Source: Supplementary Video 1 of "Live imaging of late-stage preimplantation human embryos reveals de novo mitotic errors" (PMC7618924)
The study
The authors label nuclear DNA in living mouse and human preimplantation embryos by electroporating messenger RNA, film them for up to two days on a light-sheet microscope, which limits light exposure, and study cell divisions, chromosome segregation and cell position.

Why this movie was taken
It is part of the basic description of the labelling and imaging method in mouse. The embryo was electroporated at the 8-cell stage with H2B-mCherry mRNA; no other treatment is stated. H2B-mCherry is a fluorescent histone that marks chromatin, shown here in greyscale. Labelling is described as mosaic, so some cells may be unlabelled; cell membranes are not marked. There is a single panel; each frame is a maximum projection of a stack with planes 2 µm apart. Frames are 15 min apart, and the printed clock runs from 00:00 to 33:30 (hh:mm). Scale bar 20 µm.

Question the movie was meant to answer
What do the labelled nuclei do over time in a mouse preimplantation embryo, and can individual nuclei and their divisions be followed with this method?

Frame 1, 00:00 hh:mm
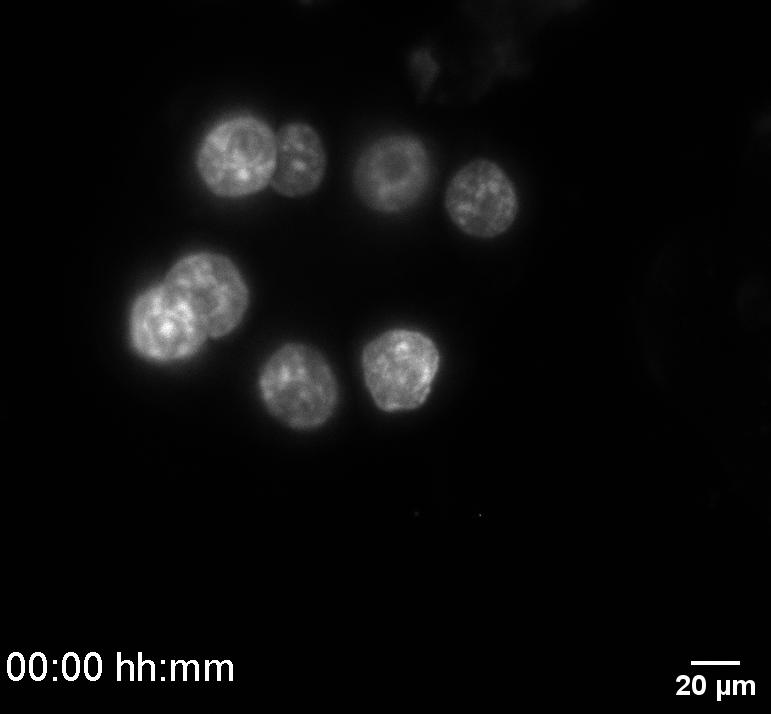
This is a mouse embryo a few days after fertilisation, a ball of blastomeres that divide without overall growth. From other work, 8-cell blastomeres flatten against each other (compaction) and polarise. Their next divisions begin placing cells inside or outside, and outer cells mostly form trophectoderm while inner cells form the inner cell mass. A fluid-filled cavity later makes the blastocyst. Here the blastomeres translate the electroporated mRNA into H2B-mCherry, which is built into nucleosomes, so chromatin reports the cell cycle, chromosome segregation and nuclear position. Membranes are unmarked, so compaction and cell shape can only be inferred.

The embryo still appears to be at the 8-cell stage: I count eight labelled nuclei, all in interphase, with smooth outlines and decondensed chromatin and no mitotic figures. Bright foci within them are probably chromocentres, the clustered pericentromeric heterochromatin typical of mouse, and the dark, rounded areas that exclude histone, clearest in the ring-like nucleus, are probably nucleoli. Nuclei differ in brightness, probably because blastomeres took up or translated different amounts of mRNA, though depth also contributes. The nuclei that overlap may simply lie at different depths in the projection, so they need not be touching or sharing a cell. The test now is whether each can be followed through mitosis.

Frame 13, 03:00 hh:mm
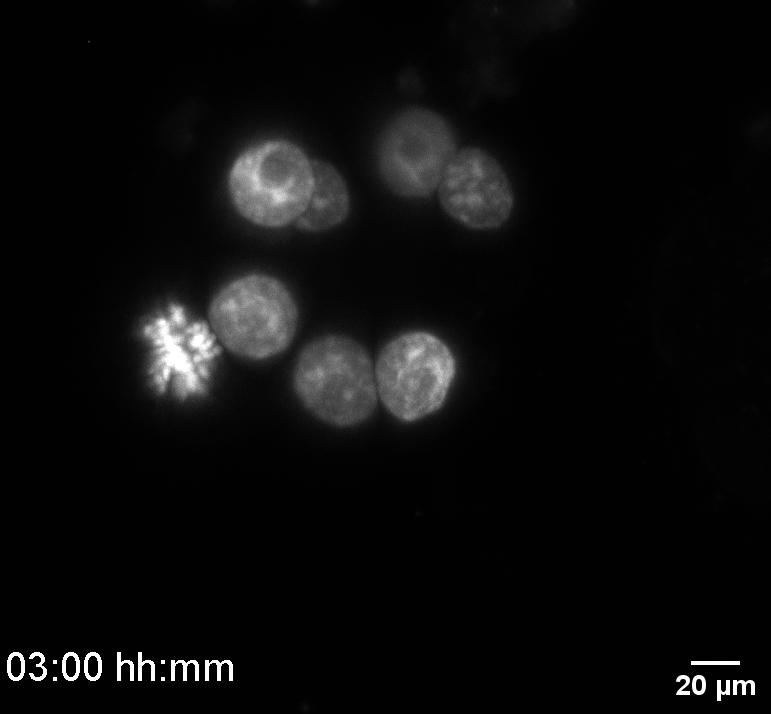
The first blastomere has entered mitosis. Its nucleus keeps a smooth outline for more than two hours, its chromatin turns finely granular by 02:30, and by 03:00 it is a rosette of separate, very bright chromosomes with arms splayed outward. This is prometaphase, so the nuclear envelope has almost certainly broken down within the last half hour. Condensin-driven compaction packs the same H2B-mCherry into less volume, which explains the sudden brightening better than new synthesis does. Mouse chromosomes carry their centromeres at one end, so the splayed arms fit centromeres gathered centrally by spindle microtubules, though the spindle is unlabelled. In other work, mouse spindles at this stage assemble without centrioles.

The other seven nuclei remain in interphase, so the blastomeres are not dividing synchronously. Several look slightly larger, as expected of cells progressing toward division. Some have moved closer together, perhaps through compaction or embryo rotation, which this projection cannot separate.

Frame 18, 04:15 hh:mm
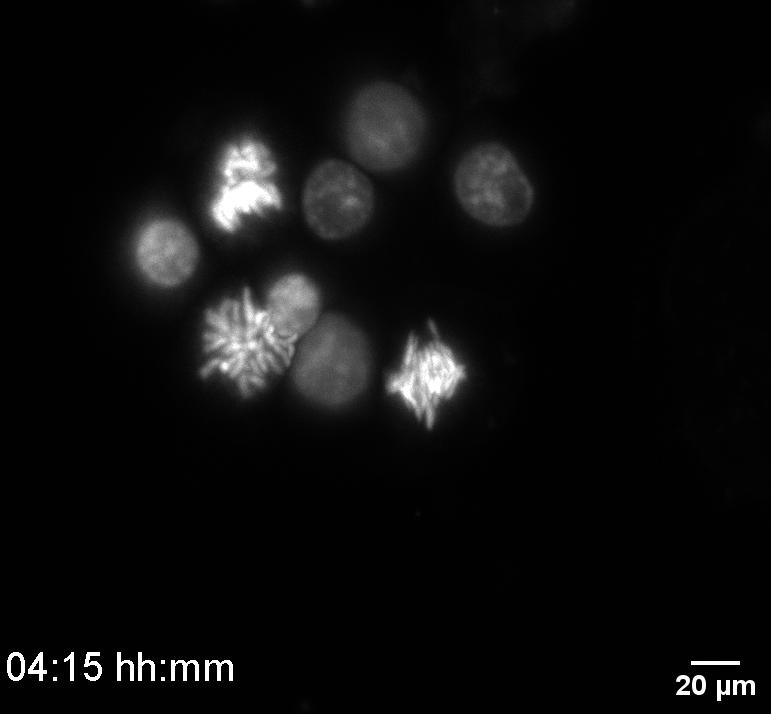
The first blastomere has finished segregating its chromosomes, and the embryo now has nine cells' worth of chromatin: two daughter nuclei, three mitotic figures and four of the original interphase nuclei. By 03:15 the sister sets are in anaphase, their arms trailing toward each other as expected when kinetochores lead. They are compact masses at 03:30, then swell and dim into small, smooth nuclei by 04:00, consistent with decondensation and envelope reassembly. No lagging chromosome or bridge is evident, though one could be missed between frames or in projection. Anaphase came so soon that the 03:00 rosette was probably nearer metaphase than I implied.

Three more blastomeres have entered M phase in sequence. One turns granular by 03:30, shows separate chromosomes by 03:45 and lines them up in an edge-on plate by 04:00. By 04:15 its arms extend to both sides of that plate, so it is in late metaphase or just starting anaphase. A second has free chromosomes by 04:00 and a splayed rosette by 04:15. The ring-like nucleus becomes threadlike by 04:00 as its presumed nucleolus fades, then condenses within 15 minutes. This stagger suggests that each cell times its own mitotic entry, probably through its own Cdk1 activation. Cytokinesis remains unseen without membranes.

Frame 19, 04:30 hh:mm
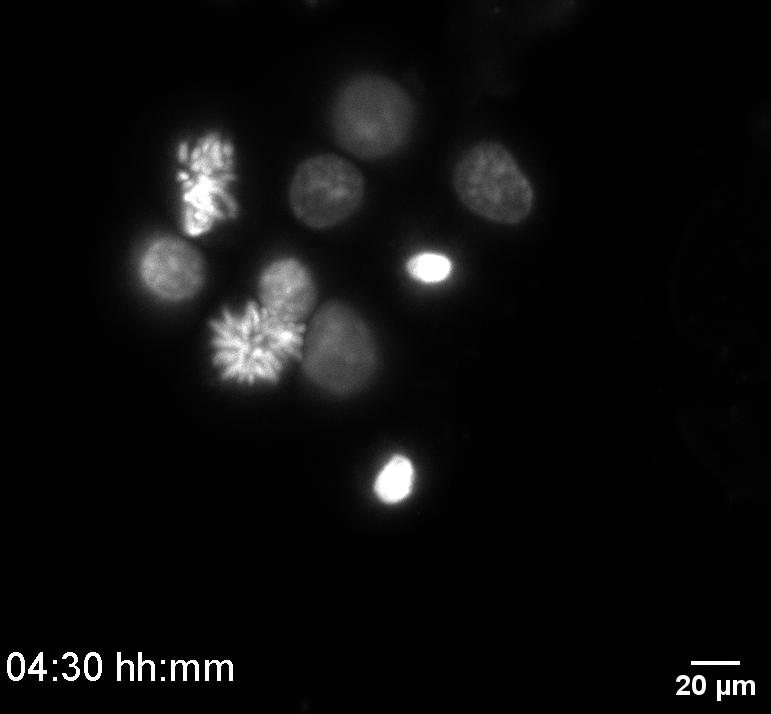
A second blastomere has segregated its chromosomes within 15 minutes, so the embryo now has ten chromatin sets. At 04:15 its chromosomes formed a spiky array with many arms running lengthwise. By 04:30 two compact, smooth sister masses lie along that axis, almost three interphase nuclear diameters apart, in late anaphase or early telophase. Separase has presumably cleaved cohesin, and so wide a separation probably needs spindle elongation as well as kinetochore pulling. No bridge or lagging chromosome is evident, though the anaphase itself fell between frames.

The other two mitotic cells have not entered anaphase. One gathers its chromosomes into a narrower band, probably a metaphase plate forming and seen edge-on, with small pieces at its margin that may be late-aligning. The other keeps a rosette with shorter, more even outward arms, probably viewed along its spindle axis. Their wait fits each cell having its own spindle checkpoint. The first division's daughters and the four other nuclei remain in interphase.

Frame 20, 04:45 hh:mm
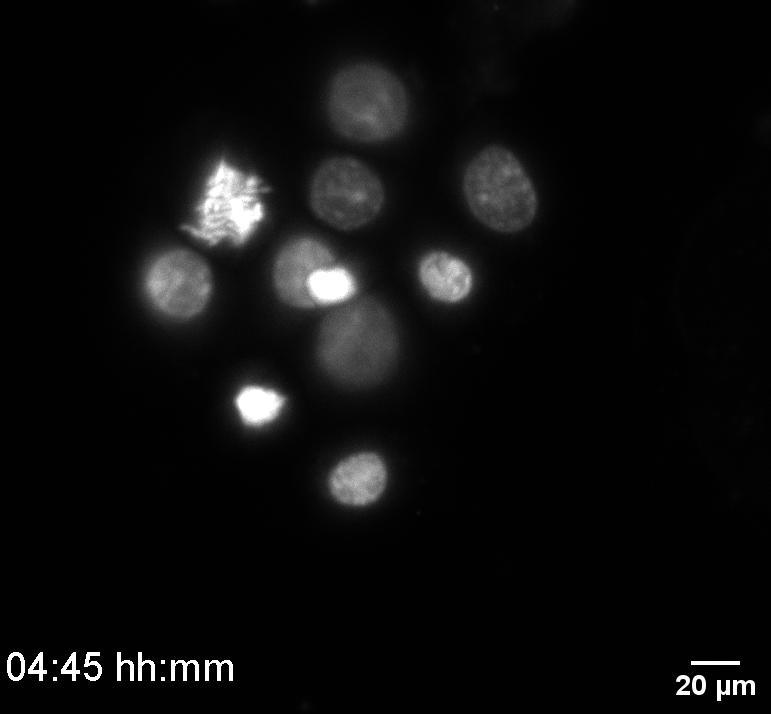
The rosette blastomere has now segregated its chromosomes, so the embryo contains 11 separate chromatin sets. Its two sister masses are already compact and about two interphase nuclear diameters apart, putting them in late anaphase or early telophase. One has a short point, perhaps a trailing chromosome arm, but no bridge is evident. The sisters parted largely across the view, so my earlier reading of this spindle as end-on was probably wrong, unless the spindle or cell turned before anaphase.

The second division's daughters are leaving mitosis. Their dense masses have become larger, dimmer, smooth-edged nuclei with internal texture, which fits chromatin decondensing after Cdk1 activity falls and the envelope reassembles. The same H2B-mCherry simply occupies more volume.

The remaining mitotic cell has turned its narrow band into a broader, ragged array with transverse arms and one projecting arm. This may be a tilted plate or anaphase onset, since no two separate sets are resolved. The other six nuclei remain in interphase.

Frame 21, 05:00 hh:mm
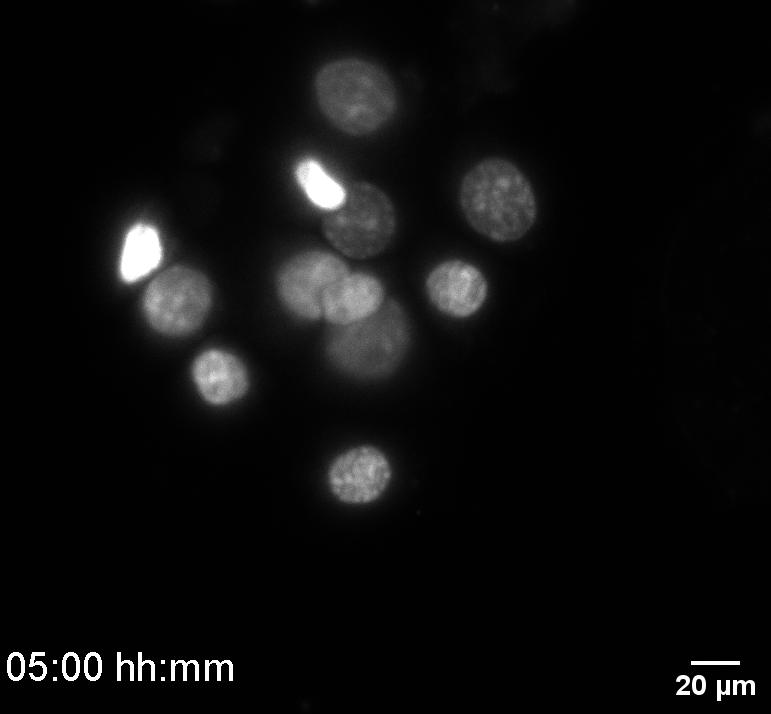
The fourth blastomere has segregated its chromosomes, so the embryo now holds 12 chromatin sets: eight daughters and four original nuclei that have not divided. Its ragged array has become two dense, smooth masses flanking the old position, about two and a half interphase nuclear diameters apart. That makes anaphase onset or metaphase just before it the likely reading of 04:45, with its transverse arms lying roughly along the division axis. Each mass is elongated across that axis, as expected of a sister plate in late anaphase or telophase. They tilt relative to each other, perhaps because the spindle bent or the daughters began rotating. No bridge or lagging chromosome is evident.

The third division's daughters have swollen and dimmed into smooth nuclei within 15 minutes. The pointed projection is gone and no micronucleus is visible, supporting a trailing arm that rejoined its set. The second pair is enlarging with distinct foci, probably re-forming chromocentres. The four undivided nuclei remain in interphase.

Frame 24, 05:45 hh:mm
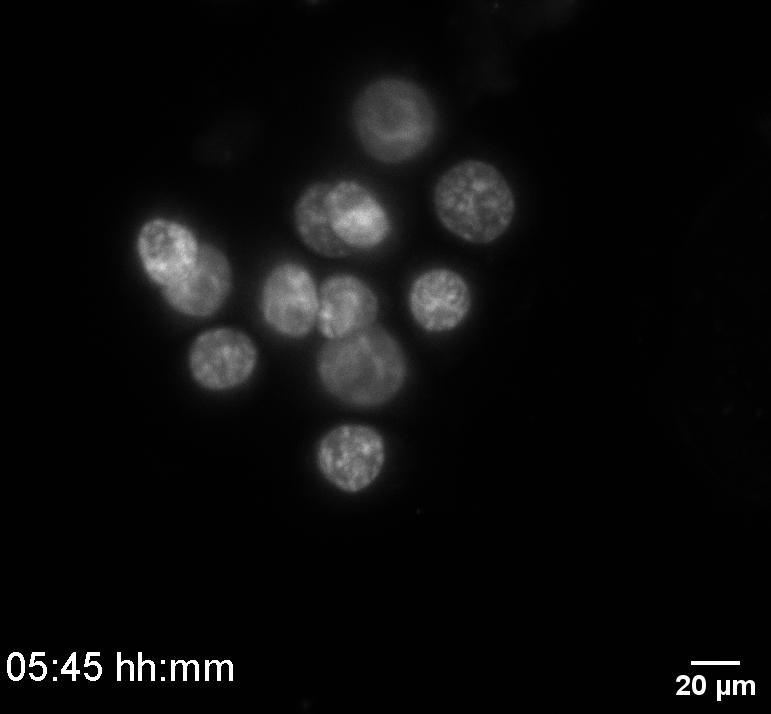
The fourth division's daughters have left mitosis, so the embryo has 12 nuclei, all in interphase: eight daughters and the four undivided originals. Their chromatin swelled and dimmed most by 05:15, then expanded more slowly into larger, somewhat oval nuclei with internal structure by 05:45. The quick phase fits decondensation after Cdk1 is switched off and the envelope re-forms; the slower growth probably reflects nuclear import. Older daughters also keep enlarging, with sharper foci that suggest chromocentres re-forming. No micronucleus is evident.

Nuclei at the edges have moved inward from several sides, including undivided ones. In other work, blastomeres round up in mitosis and then flatten against neighbours again, so recompaction could explain this; rotation could contribute. Overlapping nuclei are probably at different depths.

The four undivided nuclei stay large and show no chromosome condensation. The dividing cells thus formed an early group, and the others' delay again suggests independent cell-cycle timing.

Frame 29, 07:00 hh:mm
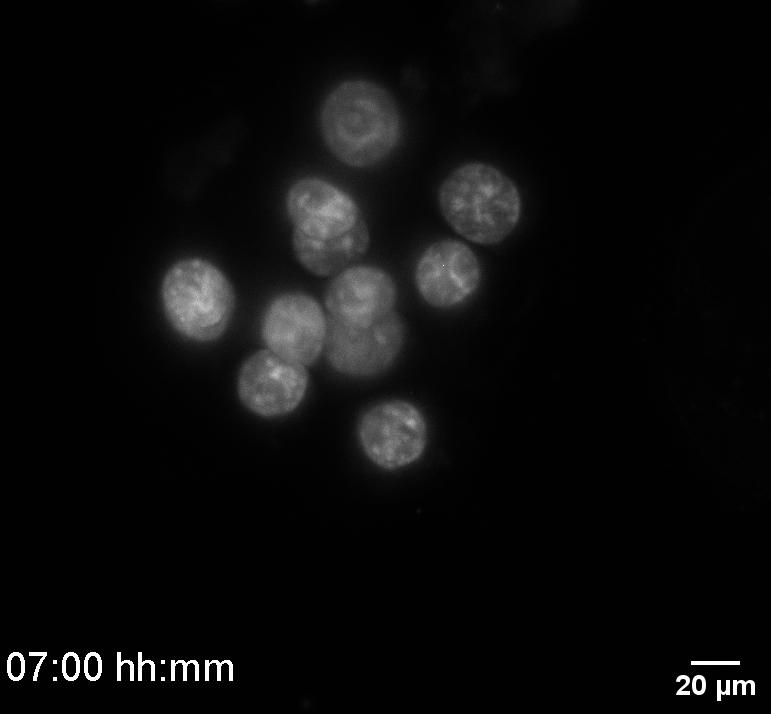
The embryo is in a lull between rounds of division: no nucleus shows mitotic condensation, and the four undivided blastomeres are still in interphase about two hours after the early group's last anaphase. The uppermost undivided nucleus shows a clearer chromatin ring, probably heterochromatin around a nucleolus turning into view. Bright foci persist in many nuclei, and the daughters have grown only slightly, so rapid post-mitotic swelling is over.

The main change is in position. Nuclei around the embryo shift mostly in the same turning direction, and one overlapping pair swings around itself likewise, so the whole embryo is probably rotating. That gives rotation more weight than I gave it at 05:45. Several outer nuclei also draw inward, so recompaction may still contribute.

One bright nucleus slides gradually across a dimmer neighbour until only a rim remains visible. This is overlap in projection, with no sign of fusion or death, so the count is best kept at 12.

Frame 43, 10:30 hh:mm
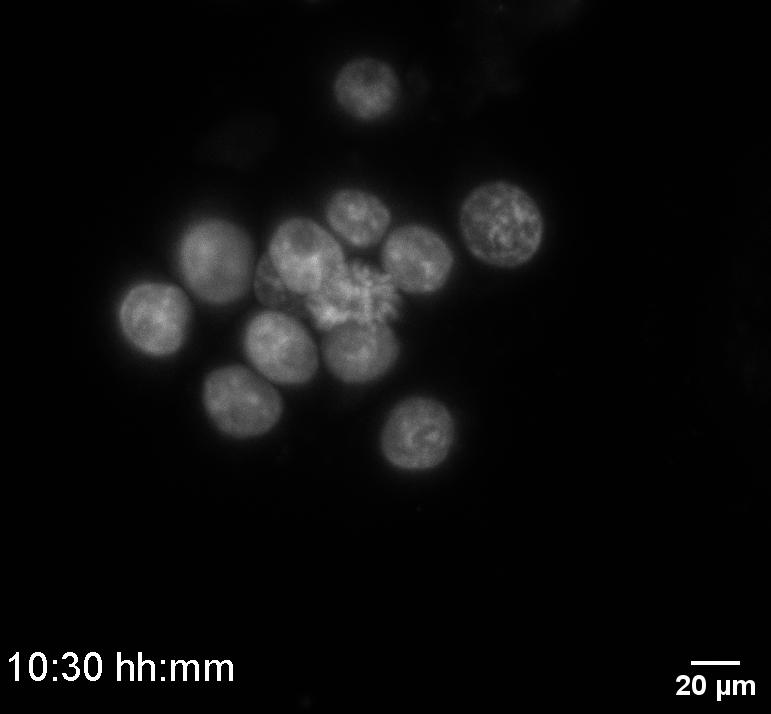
The late blastomeres are now dividing, which ends the lull. The uppermost undivided nucleus is intact at 08:15 and granular at 08:30; by 08:45 it is a rosette of separate chromosomes, still a spread, ragged array at 09:15. At 09:30 it is caught in anaphase, with two parallel sister sets about 25 µm apart and arms trailing between them. By 09:45 they are compact and about 85 µm apart, so the spindle has probably elongated strongly. The two small daughter nuclei, one at the embryo's edge and one toward its centre, then draw back to about 50 µm by 10:30 as they decondense. This roughly radial axis could place one daughter deeper, but depth is lost in the projection and membranes are unmarked, so an inside-outside division is only a possibility.

The large, dim central nucleus follows. Its chromatin collapses into a dense, ragged cluster at 09:45, probably around envelope breakdown, and spreads into separate chromosomes by 10:00, exposing the overlapping daughter nucleus. At 10:30 they form a tighter array with splayed arms, in prometaphase or near metaphase.

The embryo holds 13 chromatin sets: ten daughters, this mitotic cell and two undivided interphase nuclei. The overlapped pair from 07:00 has separated into two intact nuclei, confirming the earlier count of 12.

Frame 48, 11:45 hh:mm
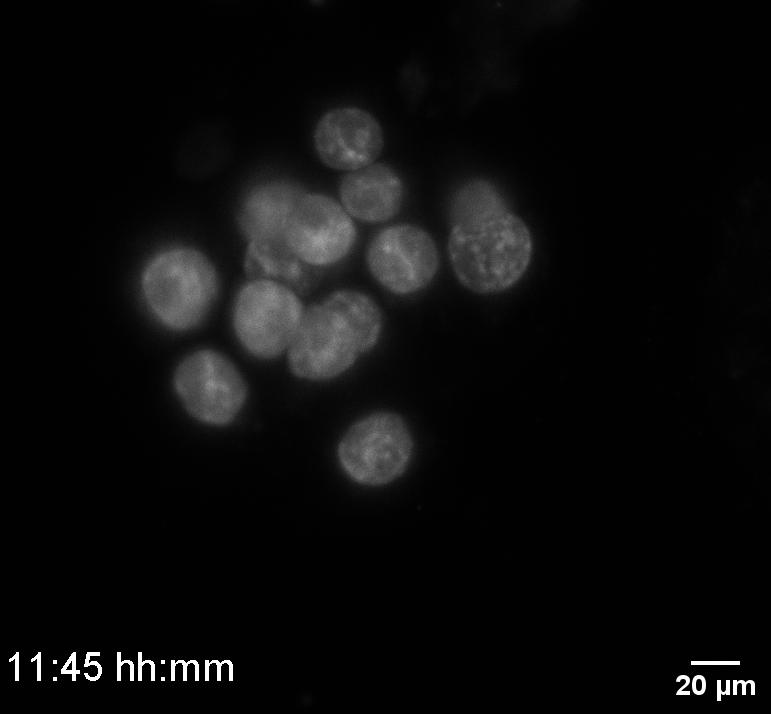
The central late blastomere has completed chromosome segregation, so the embryo now holds 14 nuclei: 12 daughters and two undivided originals. Its splayed array split into two bright masses by 10:45, already about 60 µm, or nearly two interphase nuclear diameters, apart. One lies over an interphase nucleus but emerges beside it by 11:15, so they merely overlapped in projection. Both sets dim quickly by 11:00, consistent with decondensation. The other daughter looks blurred and passes behind the large undivided nucleus before reappearing, so the sisters probably lie at different depths. No bridge or micronucleus is evident, but the blur limits that check.

The outer daughter of the preceding division moves steadily inward, while most peripheral nuclei turn together by about 10 degrees, now in the opposite sense to the turn seen by 07:00. A reversing turn fits the embryo being passively rocked or pushed by its rounding and reflattening cells better than a steady spin; reflattening after mitosis would also draw the outer daughter in.

The large undivided nucleus has more discrete bright foci, perhaps early condensation before mitosis, but its smooth outline persists and chromocentres could look similar.

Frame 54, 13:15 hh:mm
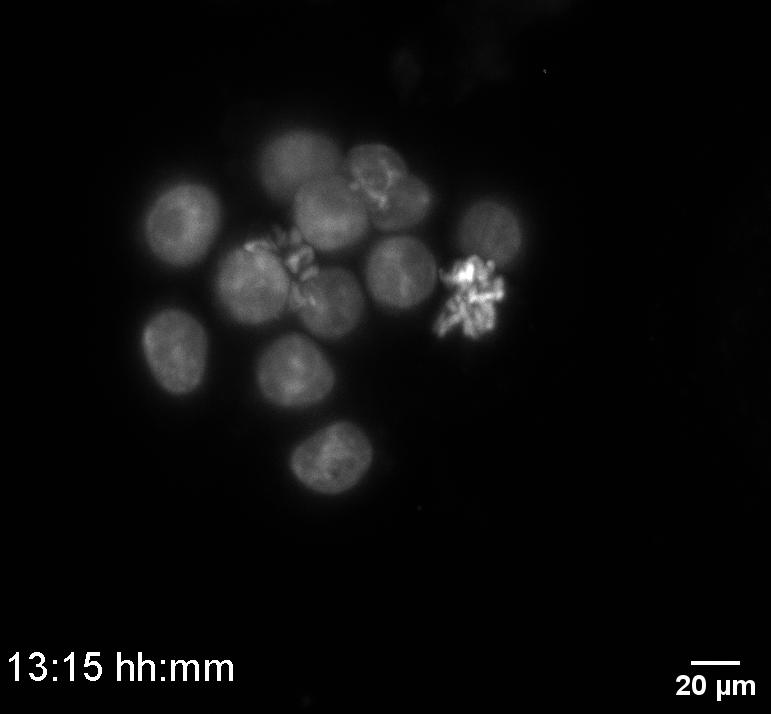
Two more cells have entered M phase, but neither has visibly separated its sister chromatids, so the embryo still holds 14 chromatin sets. In the large undivided blastomere, the foci seen at 11:45 were probably early condensation after all: its chromatin sharpens into threads within an intact outline by 13:00, then becomes a bright, ragged array of separate chromosomes by 13:15. Condensation thus took over an hour, whereas envelope breakdown probably fell within the last 15 minutes.

The central, partly hidden nucleus is slightly ahead. Its threads, visible by 12:30, collapse into a dense cluster by 12:45, then spread into separate chromosomes by 13:00. This fits clustering around envelope breakdown followed by prometaphase spreading on the spindle, although neighbouring nuclei obscure some chromosomes and its stage by 13:15 is uncertain. It can be followed back, half hidden behind a brighter daughter nucleus, to the dim undivided nucleus of 05:45, so it is the last blastomere left from the 8-cell stage.

The other 12 nuclei remain in interphase. The two daughters of the uppermost cell slide into overlap, and the ring in one probably marks perinucleolar heterochromatin.

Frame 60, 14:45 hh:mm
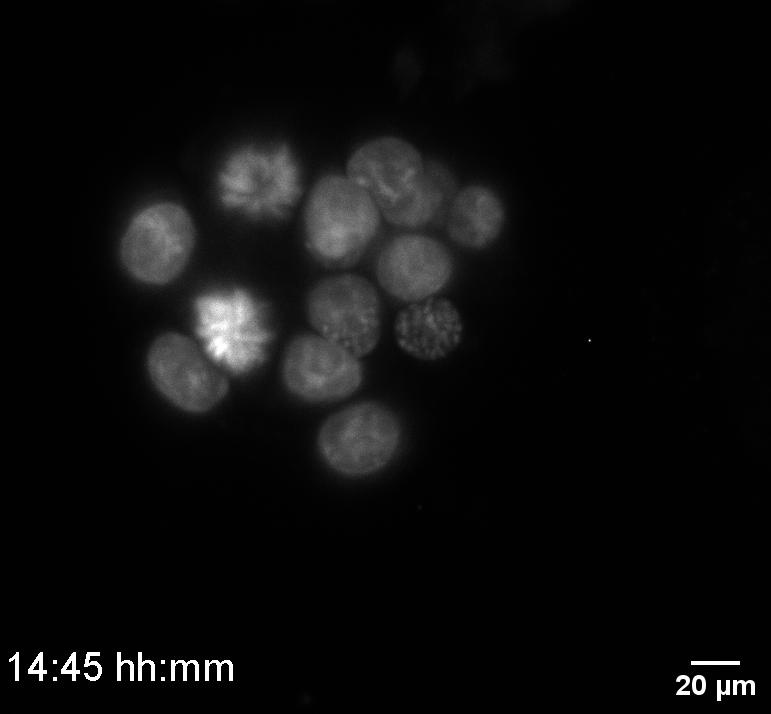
The two dividing blastomeres have segregated their chromosomes, completing the 8-to-16-cell round, while two more cells have entered mitosis. By 14:00 each earlier array is replaced by two masses about 50 to 60 µm apart. The outer cell's daughters are already dimmer and granular while the central cell's remain compact, so the outer cell overtook it despite entering later. Its tight field of short rods at 13:45 may have been anaphase starting. Daughters that can be seen clearly still carry many discrete foci, probably centromeric heterochromatin not yet regrouped into larger chromocentres. I see no bridge or micronucleus, though overlap hides some daughters.

Two smooth nuclei then condense, one by 14:15 and one between 14:30 and 14:45, the latter forming a hollow rosette that suggests a prometaphase ring around a spindle seen nearly end-on. The first can be followed back to the inner daughter of the 03:15 division, so the 16-to-32-cell round begins with a descendant of the first cell to divide, about 11.5 hours after that cell condensed. The rounds are therefore separated by only minutes: the last of one has barely finished when the next starts.

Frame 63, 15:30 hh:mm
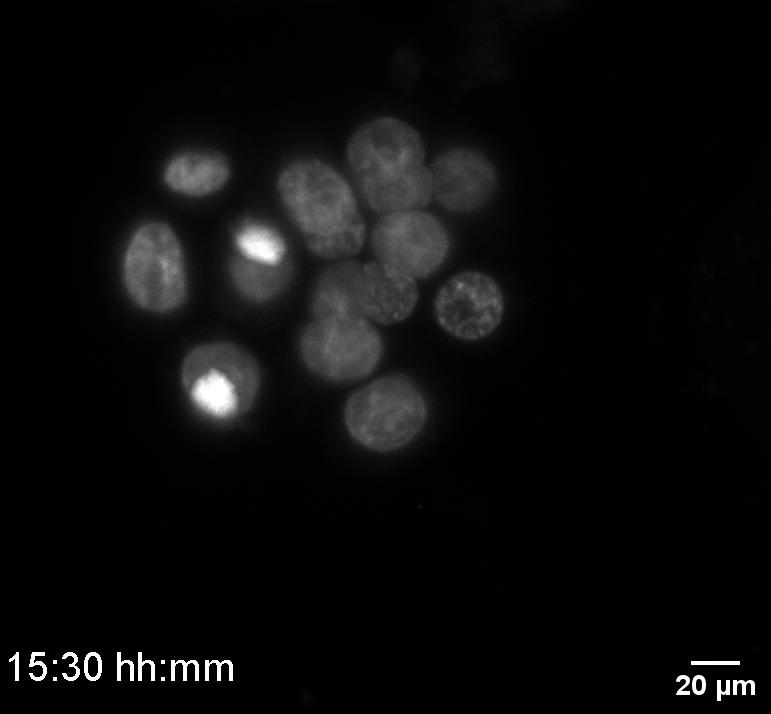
Both mitotic blastomeres have segregated their chromosomes, bringing the embryo to an inferred 18 chromatin sets, of which I can resolve about 17 in this overlapping projection. The cell with the hollow rosette divides first, between 15:00 and 15:15, although its neighbour condensed earlier; that cell keeps a ragged array of chromosomes until 15:15 and has separated by 15:30. Overtaking has thus happened again, which fits each cell waiting on its own spindle checkpoint, possibly until its last kinetochores attach.

By 15:30 the hollow-rosette cell's daughters have decondensed into smooth nuclei, one at the embryo's edge and one nearer its centre. The neighbour's sister sets are still compact and about 60 µm apart, as in telophase, with each mass overlying a dim nucleus. One of these dim nuclei is the hollow-rosette cell's inner daughter and the other an older interphase nucleus, so neither is a half-condensed cell. No bridge is evident.

Daughters from the 14:00 divisions still carry foci, but in the clearest one these are coarser and surround a dark centre, as if chromocentres were regrouping around a re-forming nucleolus.

